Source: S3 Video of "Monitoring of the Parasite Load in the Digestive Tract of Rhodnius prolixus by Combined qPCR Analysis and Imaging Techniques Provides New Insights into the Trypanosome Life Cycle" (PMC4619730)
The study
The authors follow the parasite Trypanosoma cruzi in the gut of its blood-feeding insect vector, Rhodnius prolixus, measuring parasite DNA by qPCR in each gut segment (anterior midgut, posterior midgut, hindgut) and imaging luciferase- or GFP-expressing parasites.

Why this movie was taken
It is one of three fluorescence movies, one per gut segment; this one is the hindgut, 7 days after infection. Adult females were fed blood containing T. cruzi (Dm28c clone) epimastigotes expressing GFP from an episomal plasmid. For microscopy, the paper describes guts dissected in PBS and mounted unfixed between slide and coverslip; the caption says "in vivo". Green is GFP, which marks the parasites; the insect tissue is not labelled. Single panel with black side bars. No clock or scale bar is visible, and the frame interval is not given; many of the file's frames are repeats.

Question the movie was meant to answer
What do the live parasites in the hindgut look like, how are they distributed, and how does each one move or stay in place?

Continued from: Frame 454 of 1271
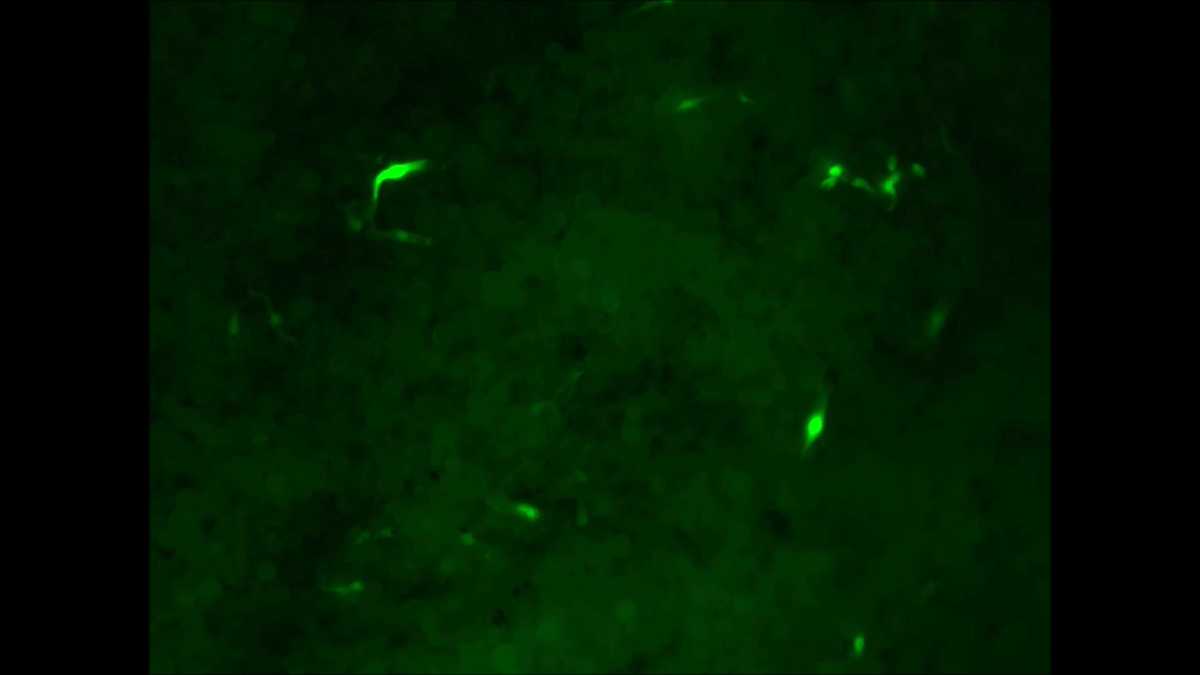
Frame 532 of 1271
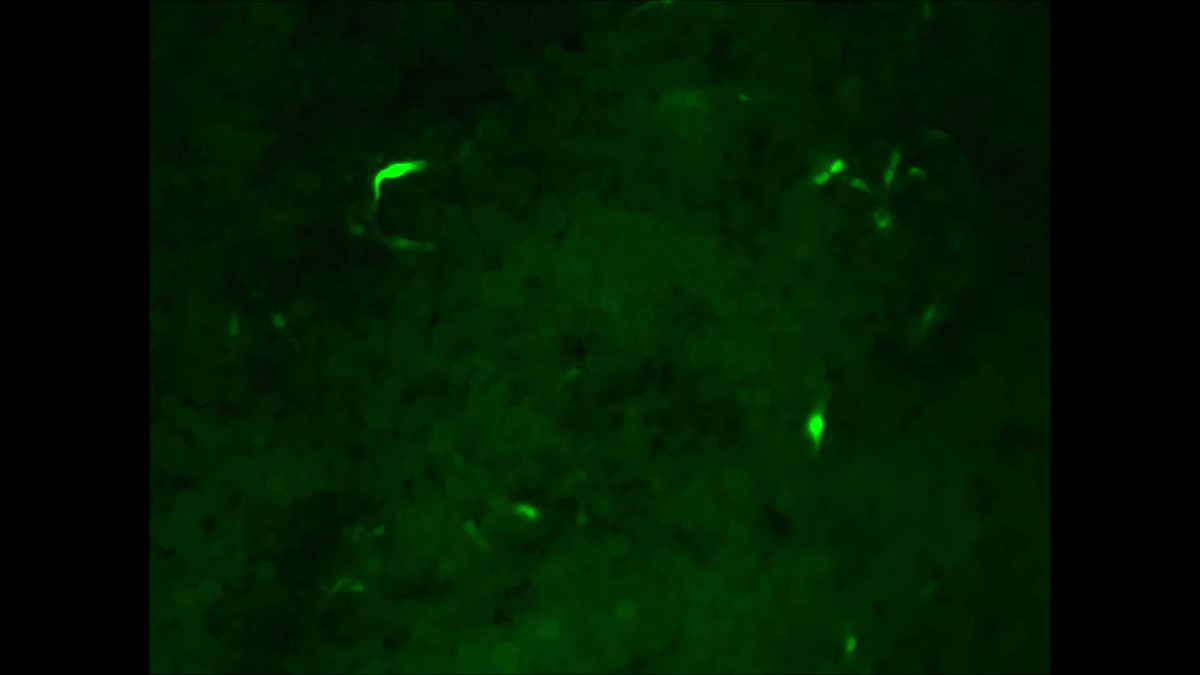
The group's longest-tethered parasite is let out again, repeating the reel-in and release cycle expected if a flagellum bends and relaxes against a hold. It begins folded against the group's centre, stretches downward alongside its neighbours, and ends as a blurred body farther out, probably tilted out of the plane. As it clears the centre, two neighbours are left lying almost end to end; the overlap had hidden how separate they are.

The two adjacent bodies swing into one oblique line yet stay in contact, again fitting a link or shared anchor. Below the bright bent cell, its neighbour's thin process now curves up to the bright cell's lower end. They may share an attachment site, though one could simply overlie the other.

The teardrop's tapering end turns downward while its faint extension keeps its place. The parasite near the top dissolves into a diffuse glow, consistent with leaving focus, and the cell below the group blurs, then sharpens, without departing.

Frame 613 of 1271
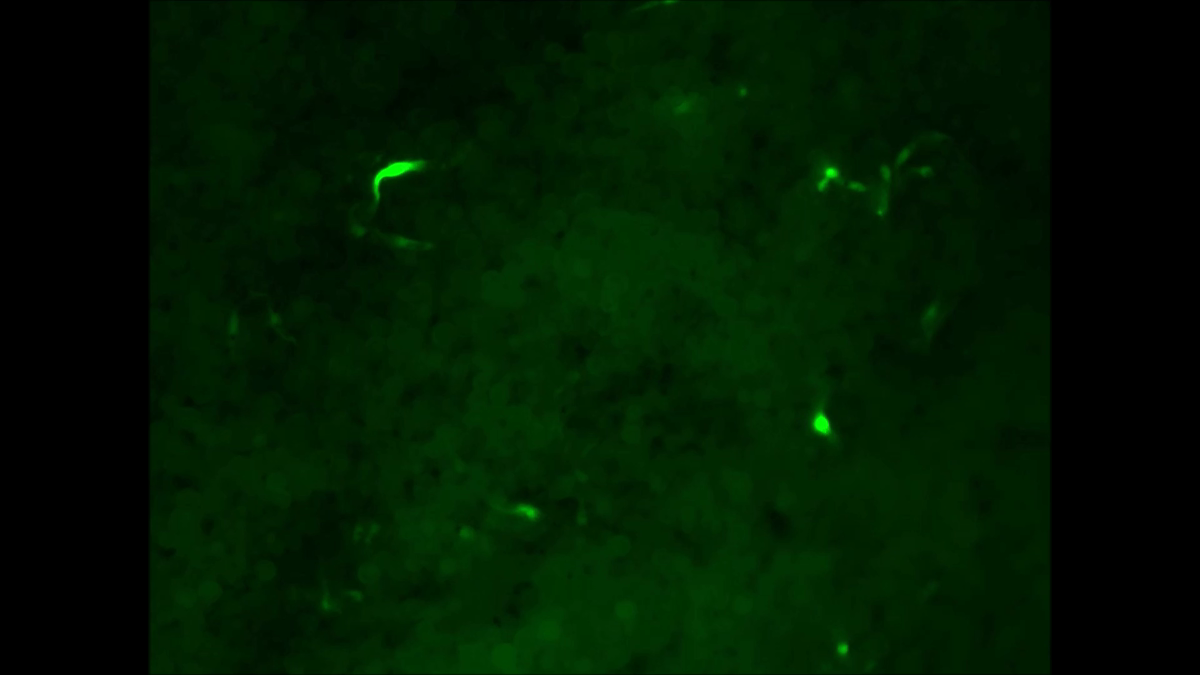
The loose group's parasites continue to sway around held points, and the overlap among them resolves further. One of the two end-to-end neighbours leans gradually outward until its far end meets a faint arc. Part of that arc is probably a dim, out-of-focus parasite that has lain just outside the group since the start and has shifted inward, with the neighbour's own tapered end overlapping it. By the end the leaning cell parts from its partner and shows a thin strand running back toward the group's centre, as a flagellum used as a tether would. The body on the long extension gathers from a blur into a small spot, still joined to the centre by a faint strand, as expected if it tilts through depth on its leash.

The cell below the group flattens, steepens, blurs and steepens again without leaving, so its movement is repetitive rather than drifting. The lower of the two adjacent bodies swings beneath its partner late on, still touching it. The teardrop's tapering end rocks sideways while its faint extension stays in place.

Below the bright bent cell, its neighbour's process keeps reaching the bright cell's lower end for most of the interval, and a small third cell sends an arched process toward the same place. This supports a shared attachment site, although late in the interval the join is less clear. At lower left, one parasite abruptly turns upright, separating from a fainter curved cell it had overlapped.

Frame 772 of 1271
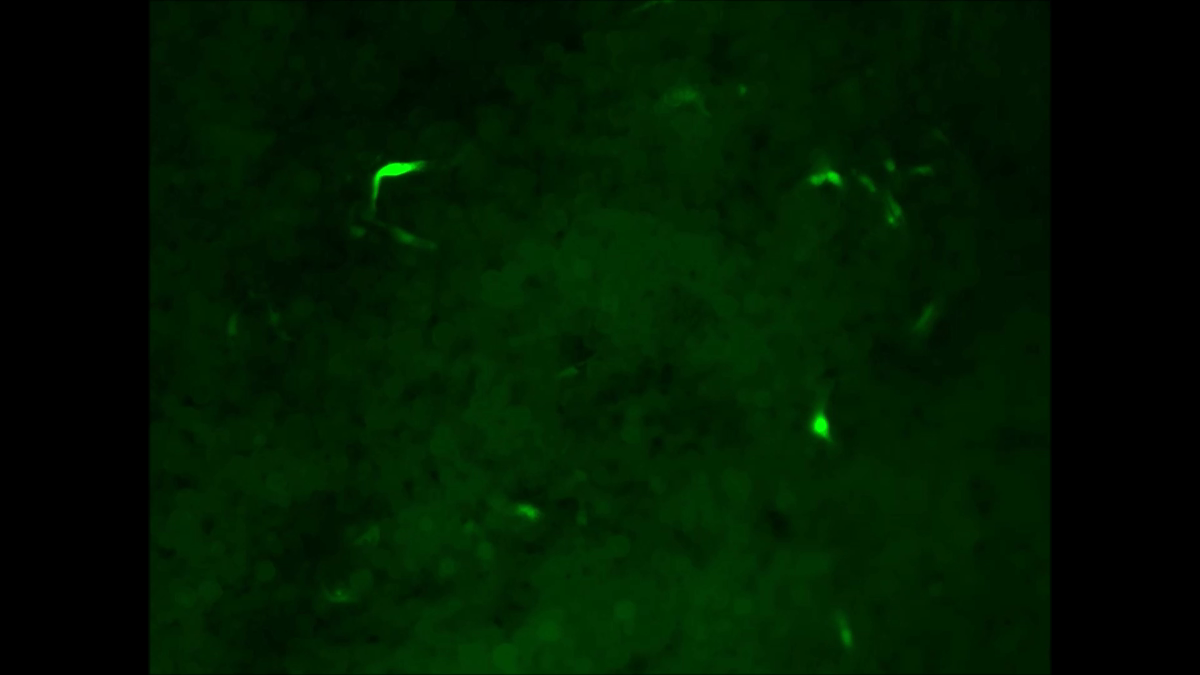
The hindgut parasites keep cycling between postures around held points, and the cell near the bottom edge now joins that pattern. It starts as a compact spot, blurs, then lies out as a tapered spindle reaching up from almost the same place. It has probably turned from end-on to side-on, which favours the loose tether I suggested earlier over slow drift.

In the loose group, two neighbours trade places around the longest-tethered body. The inner of the earlier end-to-end pair swings from upright down to that body, passes across it and ends pointing outward and down. The longest-tethered body is drawn in to a spot or blur near the centre, then stretches down again until the two overlap. The outward-leaning neighbour swings back and shortens to a small upright profile nearer the centre, probably tilting toward end-on. It leaves the dim parasite outside the group behind, which confirms that the two are separate cells. All three movements keep to the same centre, as tethering predicts.

The lower of the two adjacent bodies swings up alongside its partner without separating. The cell below the group flattens and steepens repeatedly, and the slender mid-field cell comes and goes, supporting movement through depth. The teardrop barely changes.

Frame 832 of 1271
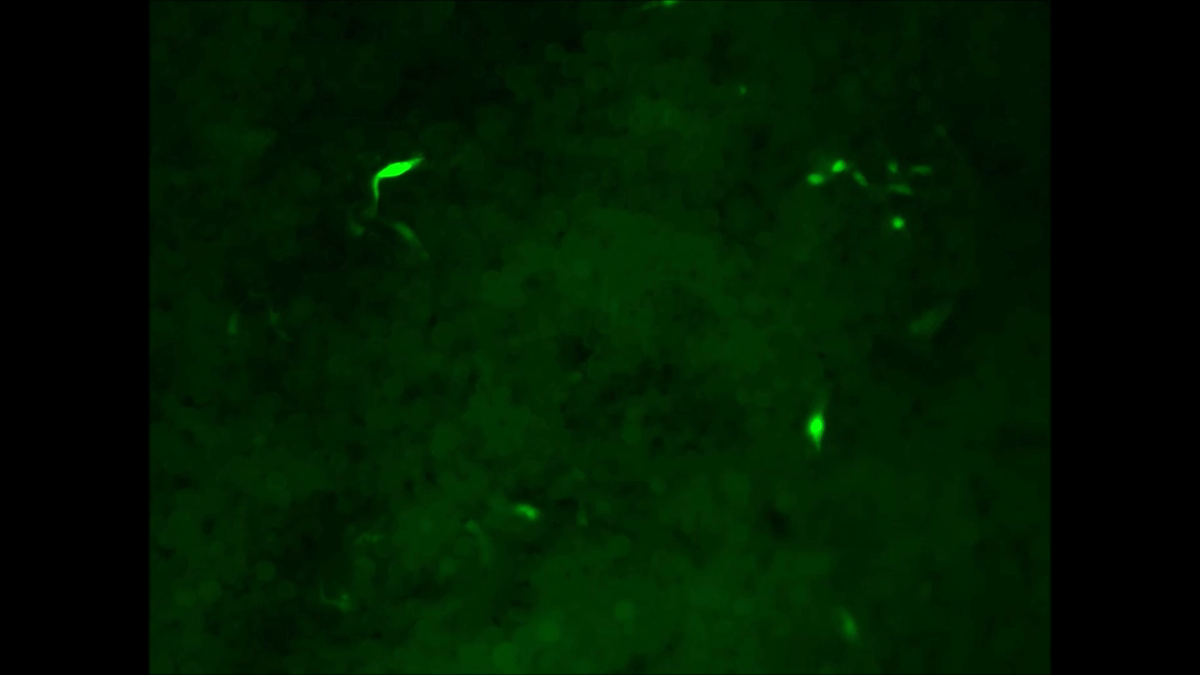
The loose group's longest-tethered parasite makes another reel-in and release, and this time its parting from a neighbour is easy to follow. Its body starts overlapped with that neighbour, draws up toward the group's centre, then moves quickly outward late in the interval. It ends as a compact bright spot, probably nearly end-on, while the neighbour is left behind as a separate spindle. No strand joining the spot to the centre is visible now, so detachment is possible, but its earlier returns favour a flagellum that is still held and out of focus.

The upper of the two adjacent bodies tilts away until a narrow gap separates them. They are therefore distinct over most of their length, which weakens the case for direct contact, though a dim link could remain.

The teardrop's tapering end again swings back to point nearly straight down around its steady extension. The parasite near the top, which had kept one position since it arrived, blurs and slides off that spot by about a body length. It is probably leaving rather than only dropping out of focus. The mid-field cell fades, as a parasite at the top edge brightens again.

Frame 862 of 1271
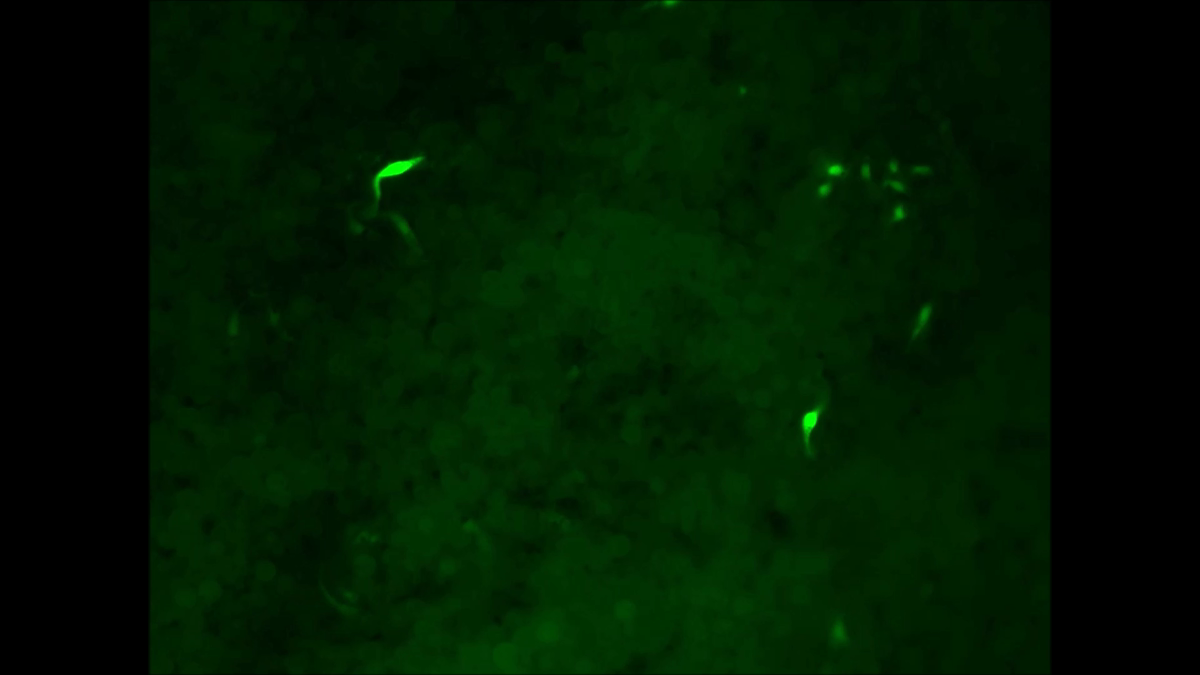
One of the retained hindgut parasites gives up its place. The compact newcomer in the lower mid-field, which had not shifted measurably since soon after it arrived, bends, and its body moves off while a thin process trails behind toward the old spot. By the end it is a dim smear more than a body length away, on the move and losing focus. A body that leads with its process behind could be swimming in reverse, or swinging on a long tether; one end may still be held. A small cell of the nearby pair fades out at almost the same time. The out-of-focus parasite near the top also slips farther from the spot it had kept.

The teardrop swings abruptly midway: its body shifts toward its extension, which now shows as a clearer arc, and its tapering end lengthens. A held flagellum bending would do this. The lower of the two adjacent bodies swings beneath its partner at about the same time, while the spindle beside them turns upright. The close timing could reflect a local disturbance, although the surrounding gut tissue does not move.

The group's longest-tethered parasite changes from a spot to a short profile and edges back toward the centre. This modestly favours a hidden tether over detachment, although no strand is visible. The cell below the group sharpens into a steep spindle again.

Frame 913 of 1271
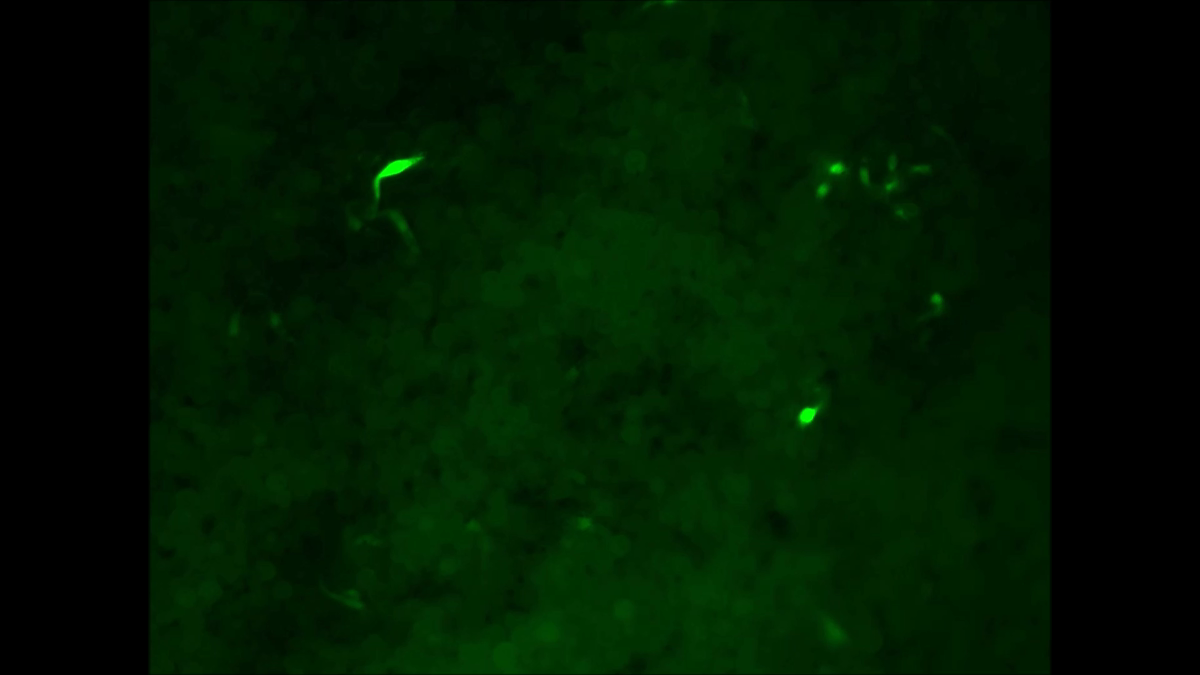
The parasite that left its place in the lower mid-field stops between two and three body lengths away. Its blur moves on in the same direction, then gathers into a small body. The unbroken trail makes it very probably the same cell, so it travelled rather than simply dropping out of focus. It now lies near where a member of the small pair had faded, so the return of that cell remains a weaker alternative.

The teardrop parasite sweeps through depth like its neighbours. It holds still at first, then its tapering end shortens and fades until only a compact oval body remains, while the faint extension stays on the same side, its hooked end showing where it lay much earlier in the movie. The tapering end has most likely tilted out of the focal plane around a held flagellum, though some contraction of the body is possible.

The cell below the group changes from a spindle to a bright spot trailing a thin process, probably its flagellum bending as the body turns end-on. A short curved piece left beneath it could be part of that process or a second, dimmer cell. In the loose group, the longest-tethered parasite flattens, dims almost to nothing, then returns as a small spot close by, favouring retention over detachment. The bright bent cell and two adjacent bodies barely change.

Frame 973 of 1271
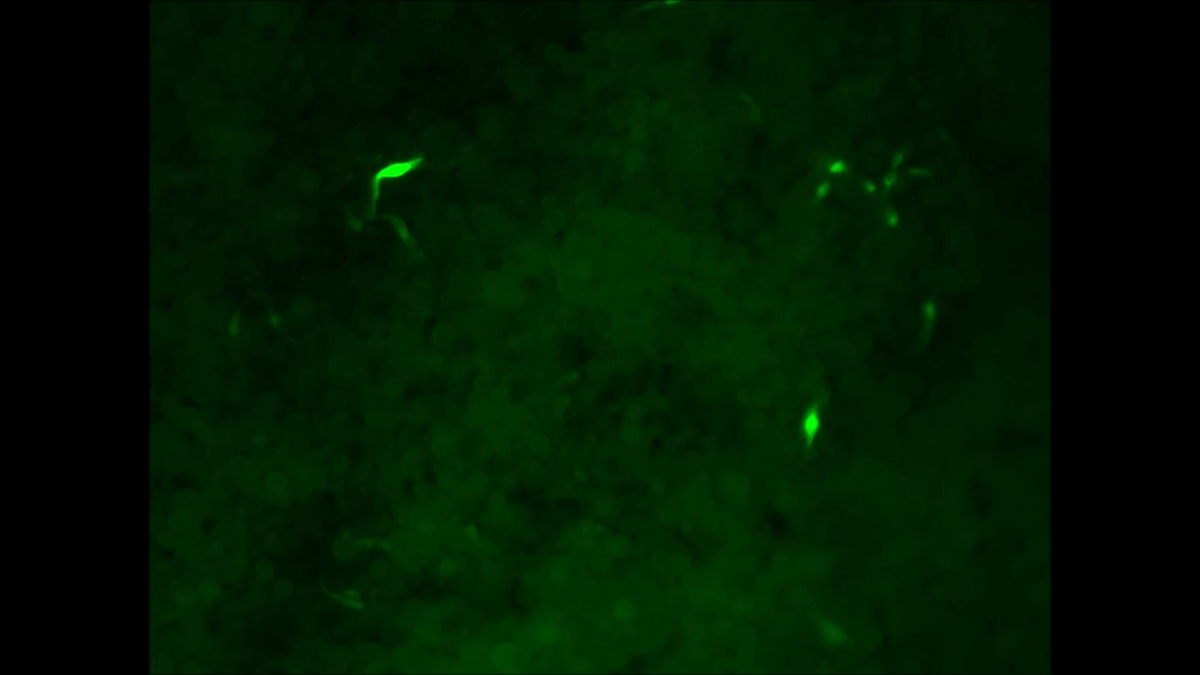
The teardrop parasite brings its hidden end back into focus, as expected of a cell pivoting on a held flagellum. It stays compact at first, then its tapering end gradually lengthens until it points straight down, while the faint extension remains on the opposite side. This return favours the tilting I proposed over contraction, although a body that shortened and re-extended would look similar.

The cell below the group moves faster and through more postures: it hooks, lies sideways with a thin process reaching outward, blurs, and ends steep with a tail hanging down. The short curved piece beneath it stays put meanwhile, so it is more likely a dim neighbour or a held part than a freely waving flagellum. The bright body never travels far, so vigorous bending is being spent against some restraint.

In the loose group, the spindle nearest the two adjacent bodies leans toward the centre and shortens to a spot, probably turning end-on, while the longest-tethered parasite swings slightly inward and becomes more upright. The relocated parasite in the lower mid-field lengthens, then fades at its new position. It may have tilted out of focus or moved on; its earlier shift shows that it is not pinned to one spot.

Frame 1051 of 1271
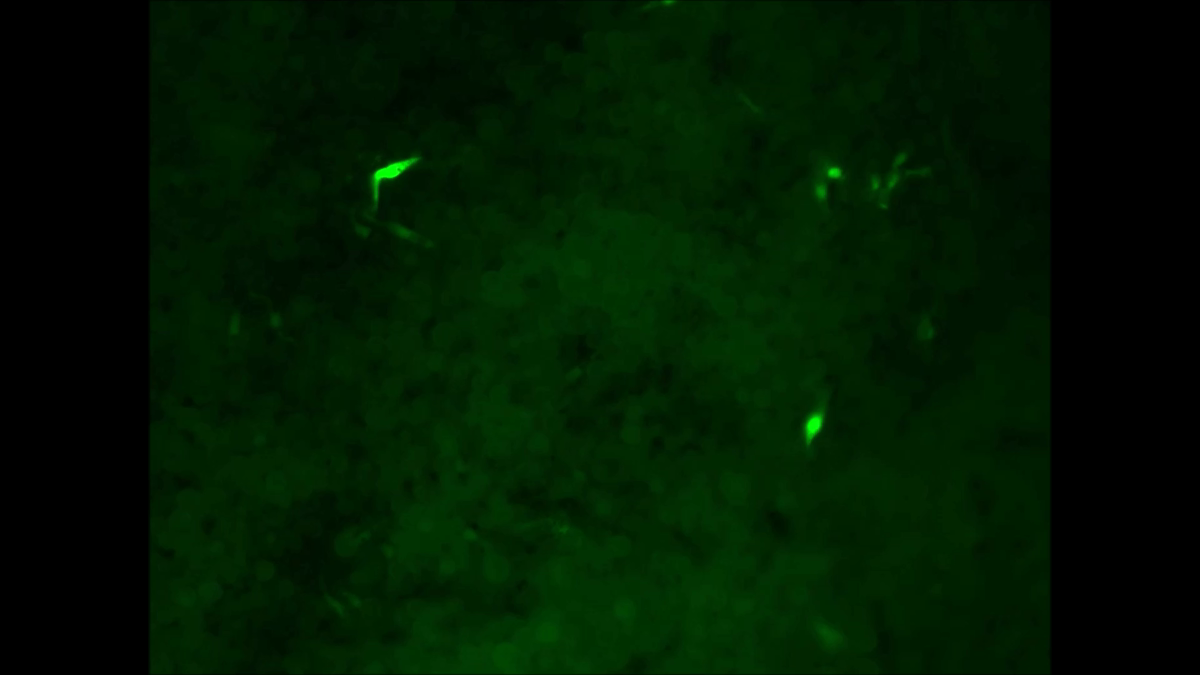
The lower mid-field parasite returns to focus about a body length back toward its original spot. It reappears early as a compact bright body, and a thin, sharply bent process reaches from it on the side of the old spot. The body shifts little for much of the interval, then blurs and dims. If it is the same cell, as its position suggests, it roams within a short range; a long, flexible tether or slow, intermittent swimming could each explain that. The out-of-focus parasite that left its place near the top behaves more freely: it travels on for about three body lengths and is lost near the edge. The cell below the group fades quickly to a faint trace, then partly returns as a short blur close by.

In the loose group, the longest-tethered parasite tilts, shrinks to a spot and ends as a small sliver nearer the centre, as a bending flagellum drawing it in and out of plane would produce.

Late on, several cells shift together: the teardrop tilts in line with its extension, the lower adjacent body turns upright, and the neighbour below the bright bent cell swings toward horizontal. The gut tissue around them holds still and their directions differ, favouring individual flagellar bending over tissue displacement, though a local fluid disturbance could contribute.

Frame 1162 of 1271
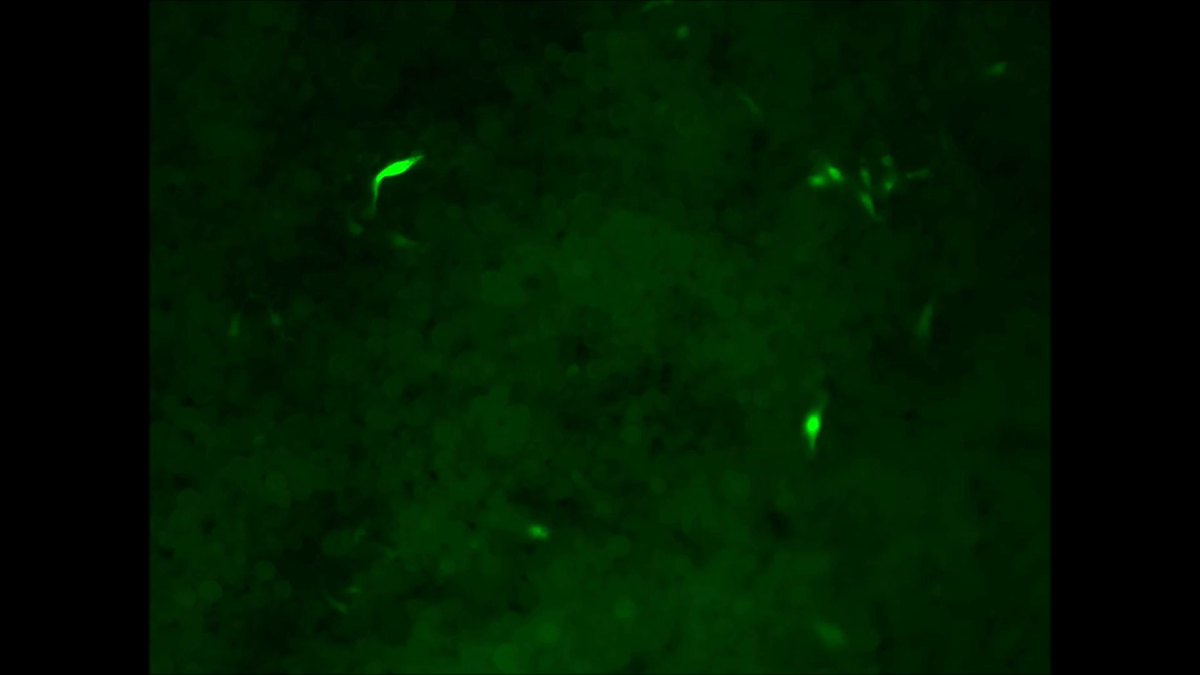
The loose group's longest-tethered parasite completes another release, recovery and release. It swings downward as a spot, folds back beside a neighbour, then extends again as a sharp spindle. While folded, it shows a thin process curling from its outer end, and the extended spindle also tapers outward. The curl could be a free flagellum or the flexible rear of the cell, so which end is held is less certain than I implied, though the repeated returns still indicate restraint.

The lower adjacent body swings sideways around its partner and closes the gap between them, consistent with a link or nearby anchors. The lower mid-field parasite sharpens, slides most of a body length back toward its original spot, pauses for a long spell, then edges on at the end. Slow, intermittent swimming now fits better than a fixed tether. The cell below the group re-forms a steep spindle, and the one under the bright bent cell rocks back and forth.

At upper right, a parasite enters at the edge of the field and moves steadily inward by about two body lengths while sharpening, another swimmer rather than a cell only coming into focus. A separate spot appears close to the top edge and stays there, away from where the earlier top parasite had been.

